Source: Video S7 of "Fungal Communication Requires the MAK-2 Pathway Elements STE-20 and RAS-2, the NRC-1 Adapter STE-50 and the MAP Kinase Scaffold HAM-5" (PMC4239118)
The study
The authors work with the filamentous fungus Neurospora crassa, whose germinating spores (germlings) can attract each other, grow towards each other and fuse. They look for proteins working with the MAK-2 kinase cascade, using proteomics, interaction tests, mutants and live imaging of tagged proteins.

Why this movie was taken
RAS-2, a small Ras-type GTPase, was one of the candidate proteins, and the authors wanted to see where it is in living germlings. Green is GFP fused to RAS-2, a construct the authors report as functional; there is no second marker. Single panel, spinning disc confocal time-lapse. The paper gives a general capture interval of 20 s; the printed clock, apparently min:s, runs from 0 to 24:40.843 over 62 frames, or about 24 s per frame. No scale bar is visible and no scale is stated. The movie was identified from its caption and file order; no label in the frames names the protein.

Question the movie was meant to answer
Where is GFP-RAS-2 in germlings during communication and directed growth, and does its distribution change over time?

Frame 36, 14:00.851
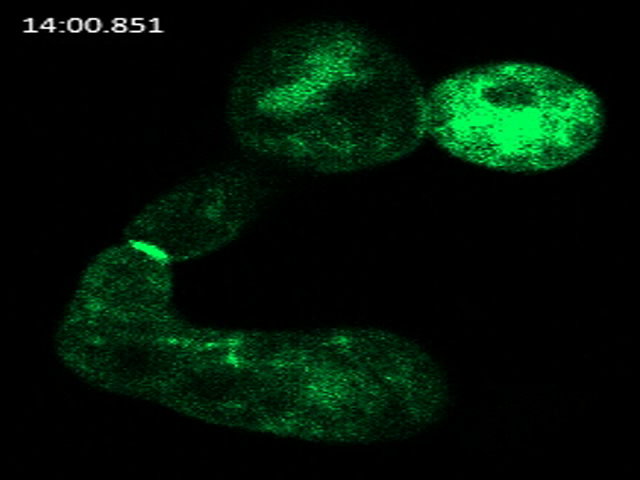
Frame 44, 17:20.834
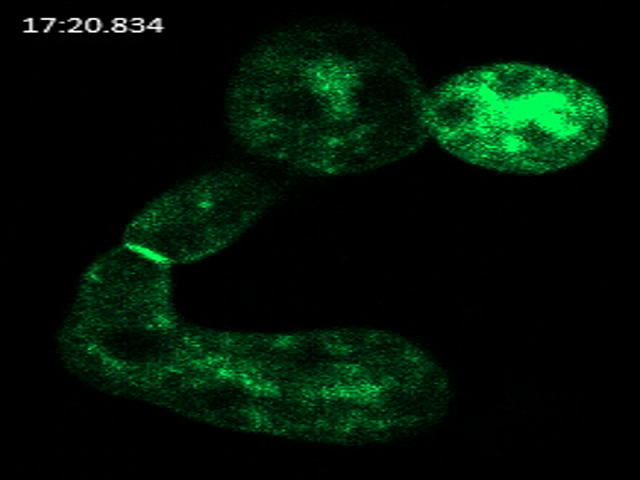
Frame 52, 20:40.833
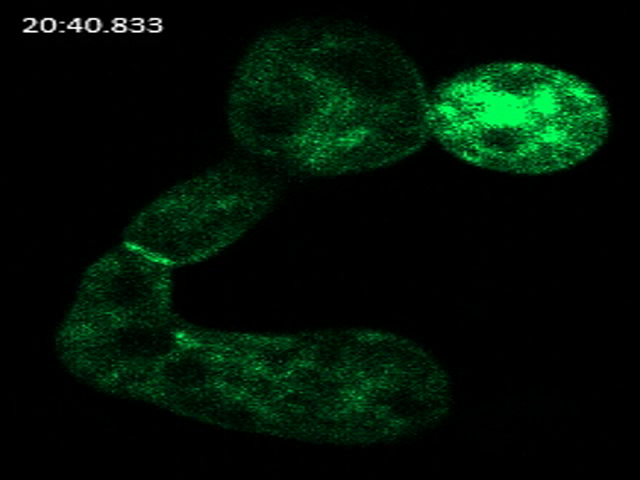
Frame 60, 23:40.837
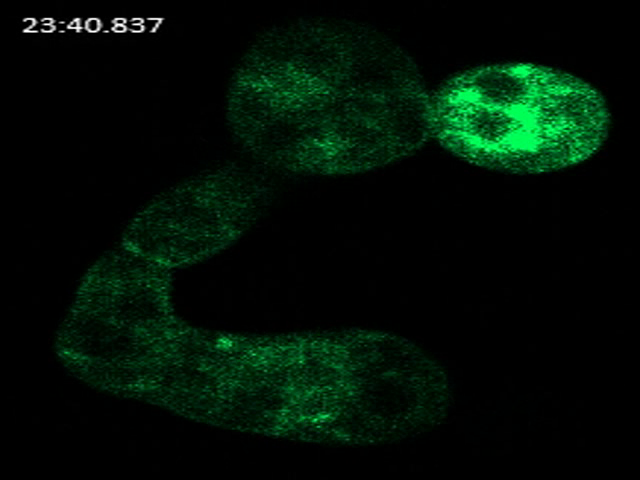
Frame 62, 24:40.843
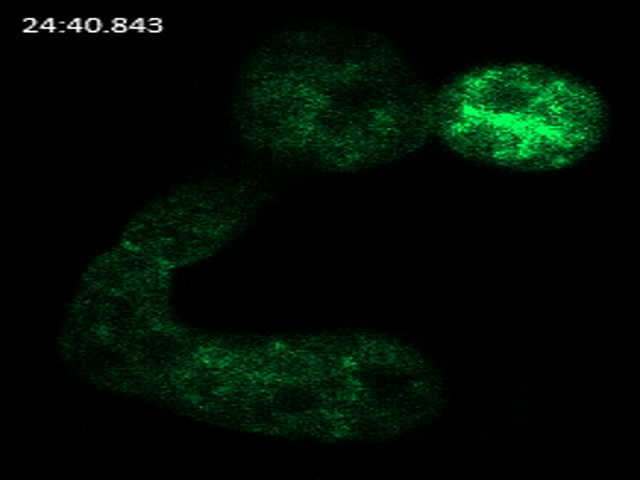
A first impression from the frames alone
The RAS-2 plate empties from its middle, partly refills, then leaves two edge remnants. Seen: the continuous plate at 18:00 is uneven by 19:00, with a weak middle at 20:40 and 21:40. It is a continuous line again at 22:00, then weak from 23:00 with two edge spots by 23:40. Cell interiors fade much less up to 20:40. Inference: this could be a ring around a starting pore seen in cross-section, reversible dismantling, or unstable pore attempts. The refill is the odd part, because one steadily widening hole would not refill. A tilting or defocusing contact could also flicker this way.

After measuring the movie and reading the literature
RAS-2 contact plate fades, more in the middle
In the one pair of fungal germlings filmed, the bright RAS-2 plate between the touching cells fades and becomes dimmer in its middle than at its edges, as another protein's plate does in a sister movie, while the apparent brief refilling is within image noise.

No pore can be demonstrated in this movie: it has one colour, one plane, no membrane dye and one pair of cells, and I saw no organelle cross the contact in frames 47-62. What follows is about the plate.

When two Neurospora germlings meet, GFP-RAS-2 builds a bright plate at their contact. The paper's account stops there: Figure 5B ends at 18:40 and the text mentions only contact-point localization. The movie runs to 24:40, and the first reader saw the plate empty from its middle, refill and leave two edge spots.

The emptying is real in this contact. The middle/edge ratio was below 0.85 in 0 of 14 frames from 33 to 46 and in 14 of 15 from 48 on, with a median of 0.59. Among 400 control lines elsewhere in the cells, about 1% or fewer changed as much. The middle halved between frames 46 and 52 while the lower cell lost 15% and the conidium almost nothing, so bleaching alone fails. Three cautions apply. The plate is saturated until about frame 44. Its ends lie where side membranes join; subtracting an upper bound for that excess flattens frames 48-51, leaving a clear dip only in 52-55. A faint line still spans the contact in some late frames.

The refill is not established. In frame 56 both edges and the side membranes brightened too, and a third of control windows show a jump as large at some time. The edge remnants are visible but weak.

A comparison comes from Video S2, where HAM-5-GFP forms a plate, then a dumbbell, then two dots, then nothing, with the ratio falling from 1.05 to 0.23 and no refill. The measurement thus finds a case anyone can see. STE-20 (0 of 34 frames), MAK-2 (0 of 12) and STE-50 (0 of 26) do not hollow, though small plates could hide a gap. In print, BUD-6 is a ring during pore opening and then disappears, and MSS-4 expands around the pore.

My best reading, at about even odds, is dispersal from the centre as a pore opens. Its main rival is whole-plate loss with ends kept bright by the membrane junction. Edge peaks drift from 25 to 36 pixels apart, but unsteadily. If right, RAS-2 is a further member of a known pattern. Face-on z-stacks with two cytoplasmic colours would decide.

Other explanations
1. RAS-2 leaves the whole plate without a pore, and the ends look brighter because the side membranes join there. About 33%. For: junction correction flattens frames 48-51, and 56-57 partly; final edge values are near membrane level. Against: frames 52-55 stay at 0.55-0.73 after an upper-bound correction.

2. Tilt or focus change of an intact plate. About 12%. For: one optical plane; side membranes flicker. Against: cell areas hold within a few percent to frame 61, the plate angle stays 22-26 degrees, the deficit lasts over 5 min. Frame 62 is dim (lower-cell area -13%).

3. Reversible dismantling or unstable pore attempts (true refill). About 5%. For: frame 56 is continuous. Against: edges and side membranes rise with it, within control-window noise.

4. Bleaching alone. Rejected: other regions hold while the plate halves.

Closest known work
Nearest: PMC3265482 (opened, passages read). BUD-6-GFP concentrates at germling contacts, forms a ring during pore opening and disappears after cytoplasmic continuity; SPA-2 very similar. Same sequence; different protein, and there the ring is tied to continuity. Left as new: only that RAS-2 may do it too, in one pair.

PMC3521734 (opened, passages read): GFP-MSS-4 expands concentrically around the expanding pore, images representative of 20 fusion events. Same site and stage, different protein.

PMC4238974 (opened, passages read): HAM-5-GFP stays at the contact until the cytoplasms mix. Same loss at fusion; no ring in the passages read.

PMC12561907 (opened, passages read): CSR-3 and pore stability; no RAS-2 in those passages.

PMC6455062 (review, opened, passages read): RAS-2 as an upstream MAK-2 regulator and of CAP-1/CR-1; no plate loss in those passages.

PMC3797800 and PMC6070293 (search openings only, a check, not opened): Ras1 in fission yeast mating.

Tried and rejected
True refill: tested against control windows, side membranes and a straight decline; not above noise. Bleaching alone: rejected with four control regions. Junction brightness as the whole cause: tested, explains frames 48-51 but not 52-55. Chance unevenness: control lines, 1% or less. Steady outward movement of the edges: not steady. Splices: none, the clock runs forward. Cytoplasmic mixing: not testable by intensity; no organelle crossing seen.

